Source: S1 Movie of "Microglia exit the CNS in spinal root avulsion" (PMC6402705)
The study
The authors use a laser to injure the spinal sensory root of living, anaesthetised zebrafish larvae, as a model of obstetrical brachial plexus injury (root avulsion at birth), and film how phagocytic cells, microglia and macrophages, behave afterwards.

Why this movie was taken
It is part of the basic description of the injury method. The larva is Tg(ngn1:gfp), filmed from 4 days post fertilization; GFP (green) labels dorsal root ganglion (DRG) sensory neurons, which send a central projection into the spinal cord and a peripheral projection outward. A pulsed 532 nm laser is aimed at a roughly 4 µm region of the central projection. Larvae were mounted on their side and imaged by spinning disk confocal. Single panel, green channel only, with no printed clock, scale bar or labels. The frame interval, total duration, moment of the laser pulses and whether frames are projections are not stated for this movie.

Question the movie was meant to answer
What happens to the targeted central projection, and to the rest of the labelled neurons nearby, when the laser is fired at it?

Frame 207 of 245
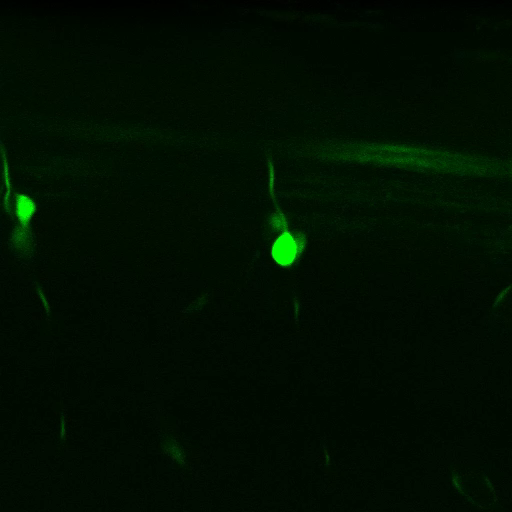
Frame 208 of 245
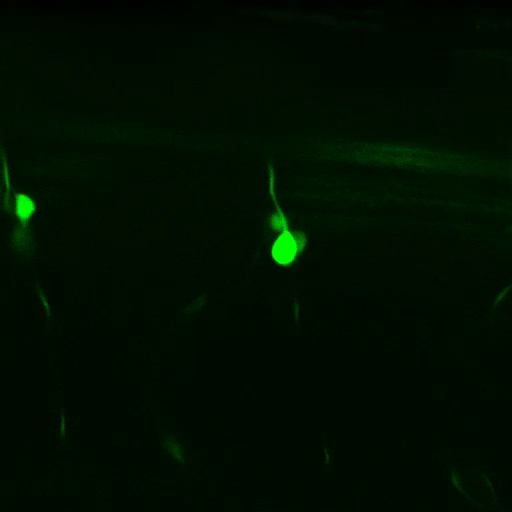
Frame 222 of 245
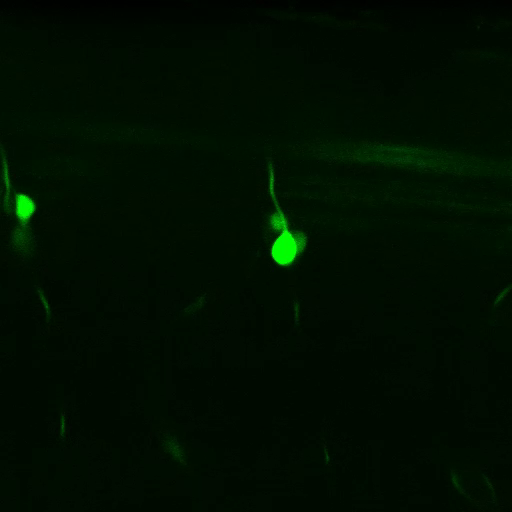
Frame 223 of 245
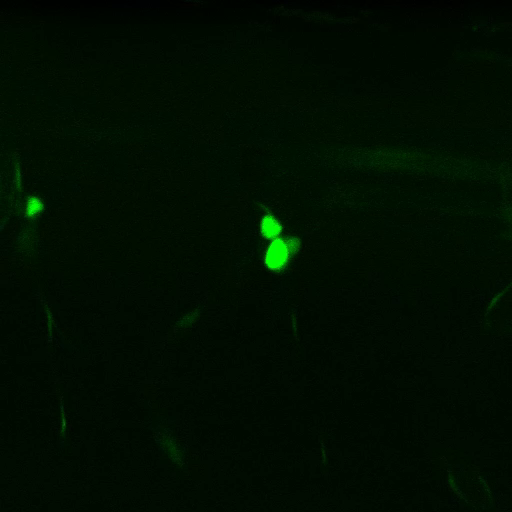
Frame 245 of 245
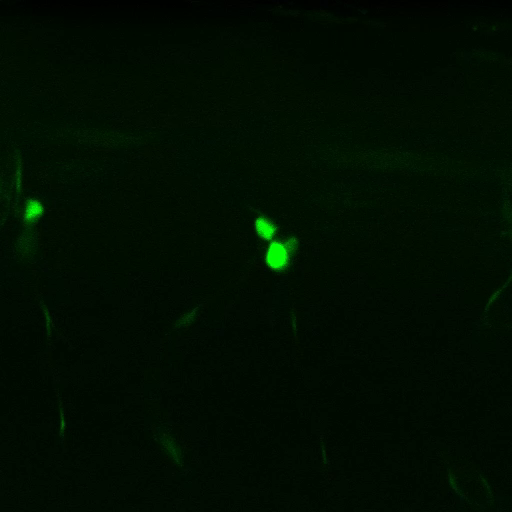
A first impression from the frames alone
Dorsal tissue draws together across two segments when the root is lost, and stays that way. Seen: between frames 222 and 223 the targeted trio moves toward the neighbour and the neighbour moves toward the trio. Ventral process segments below the neighbour hardly shift. The shortening persists to frame 245. Inference: the direction helps to separate causes. An expanding bubble or swelling at the targeted root should push the neighbour away, but it moves toward the root. That favours shortening, such as contraction of the muscle segment between them, contraction of wounded tissue, or a bend of the dorsal trunk. Established: a pulsed laser can damage tissue mechanically beyond its focus, and wounded muscle can stay contracted. A local root injury would then carry a muscle or mechanical component, which matters when later phagocyte recruitment is interpreted. The time per frame is unknown, so a long twitch is not excluded.

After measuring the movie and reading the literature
Laser root injury pulls neighbouring ganglia together
In one filmed injury, the targeted ganglion and its uninjured neighbour jump about 7% closer together in the single frame in which a zebrafish sensory root is cut by a laser, much more near the spinal cord than lower down, and they have not moved apart again when the clip ends; local muscle cramping is a likely but untested cause.

The tests that would identify the cause cannot be run on these files: there is no sham or off-target pulse, muscle label, calcium signal, 3D stack, frame interval or second root hit. What follows rests on 1 of 1 root hits, in one larva.

When the laser removes the targeted sensory root, the tissue around it moves too. Between frames 222 and 223 the targeted ganglion and its uninjured neighbour jump toward one another. Their separation is 259-262 px before, including focus sweeps, and 241 px just after, about 7% shorter. Matching each landmark to the best pre-injury focal plane, the target moves 8 px and the neighbour 11 px, in opposite directions; the same test on pre-injury frames changes the gap by less than 1 px.

The effect is strongest dorsally: -18.6 px at ganglion level, -4.8 px at the upper peripheral axons, -2.4 px lower down. The last is within ordinary focus error, up to 2.7 px at ventral levels. Right of the target, a muscle-boundary arc appears to slide left 10-15 px, somewhat more than the target, so a little shortening may extend there; nothing is visible beyond the neighbour. Most measured strain lies between the ganglia. A roll or stage shift fits this poorly, and a bubble should push the neighbour away. Slight darkening at frames 223-224 allows a brief bubble, not the lasting shape.

The ganglia do not move apart again. After a 2.4 px rebound, template tracking suggests slow tightening to -20.2 px, but centroids give 243.3 px at both 224 and 245, partly because the thresholded cells split. No recovery is firm; tightening is tentative. The 23 frames may last only seconds. Injury contracture of dorsal muscle is my best explanation, at about 50%; passive collapse or a bend and an unfinished twitch remain.

No opened movie repeats the two-sided approach (0 of 3 can test it). S11, the only other laser hit, shows a microglia jumping 51 px in one 150 ms step while it dims, and a corner object vanishing for about 6 s. That is abrupt displacement or defocus, and it recovers, which counts against persistence as a rule. The paper reads it as migration within seconds and reports an off-target control; one movie cannot overturn that.

The source paper presents S1 only as successful ablation; in the text and in Figs 1, 4, S1, S2 and S18, I found no mention of muscle or displacement. Muscle contraction during laser axotomy is documented in C. elegans (PMC3590135). This is a well-measured single case of a known kind of collateral effect.

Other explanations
1. Passive tissue collapse toward the lesion, or a maintained bend: about 25%. For: immediate; root stump and trio tilt; right-hand tissue also follows. Against: both ganglia move toward a point between them rather than onto the targeted root.
2. A twitch not yet relaxed: about 15%. For: frame interval unknown; in S11 a background object lost at the hit returns about 6 s later; 23 frames of S1 could be only seconds. Against: no relaxation trend at soma level after frame 224.
3. Cavitation bubble or swelling as sole cause: about 5%. For: darker root area at 223 (minimum 12.2) and 224 (12.7) against 13.4-13.9 before and 13.6 after. Against: the neighbour moves toward the hit; the shift outlasts the dark patch.
4. Rigid roll, focus or stage drift: about 4%. Against: focus sweeps change the gap by at most 2.5 px; 7% foreshortening needs about 21 degrees of tilt, yet both ganglia match nearby pre-injury planes (0.98). For: depth did change, and 3D distance was not measured.
5. Recoil of the cut root alone: about 1%. It may add to the trio's ventral shift but does not move the neighbour 10 px.

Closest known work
Nearest opened: PMC3590135 (passages), femtosecond axotomy in C. elegans. Same: laser aimed at an axon affects adjacent muscle; contraction/relaxation of a muscle cell recorded (Media S2); 44 of 56 successful axotomies showed fibre disruption. Left as new: in a zebrafish root-injury model, one event in which an uninjured neighbouring ganglion is drawn about 7% closer and stays there to the end of the clip.
PMC6996490 (passages): same group and model; says the laser is scaled to minimise surrounding damage; no muscle contraction or displacement in the passages returned.
PMC3933190 (passages): electrical injury in zebrafish reaches muscle cells; no contraction in the passages returned.
PMC11487088 (opening only, not opened): brain wound closure by tissue contraction over 24 h. Differs in time scale and tissue.
PMC5031802 (opening only, not opened): live zebrafish muscle membrane repair and macrophages.

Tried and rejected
Focus change: rejected by matching to many pre-injury planes. Large y shifts of peripheral axon spots (nb_seg1 303 to 321 px) mostly reflect oblique axons and depth, so not counted as displacement. Dorsal fascicle y shifts were inconsistent. Single-frame skin match -3 to -4 px, but 0-3 px in averages with mixed sign, so no dorsal bulge is claimed. Fig 1B could not test the gap. Bubble: only a weak darkening at 223-224. Earlier wording of steady tightening was softened after comparing a check with the centroids of a check. Pixel size of S1 is unknown, so results stay in pixels and fractions.

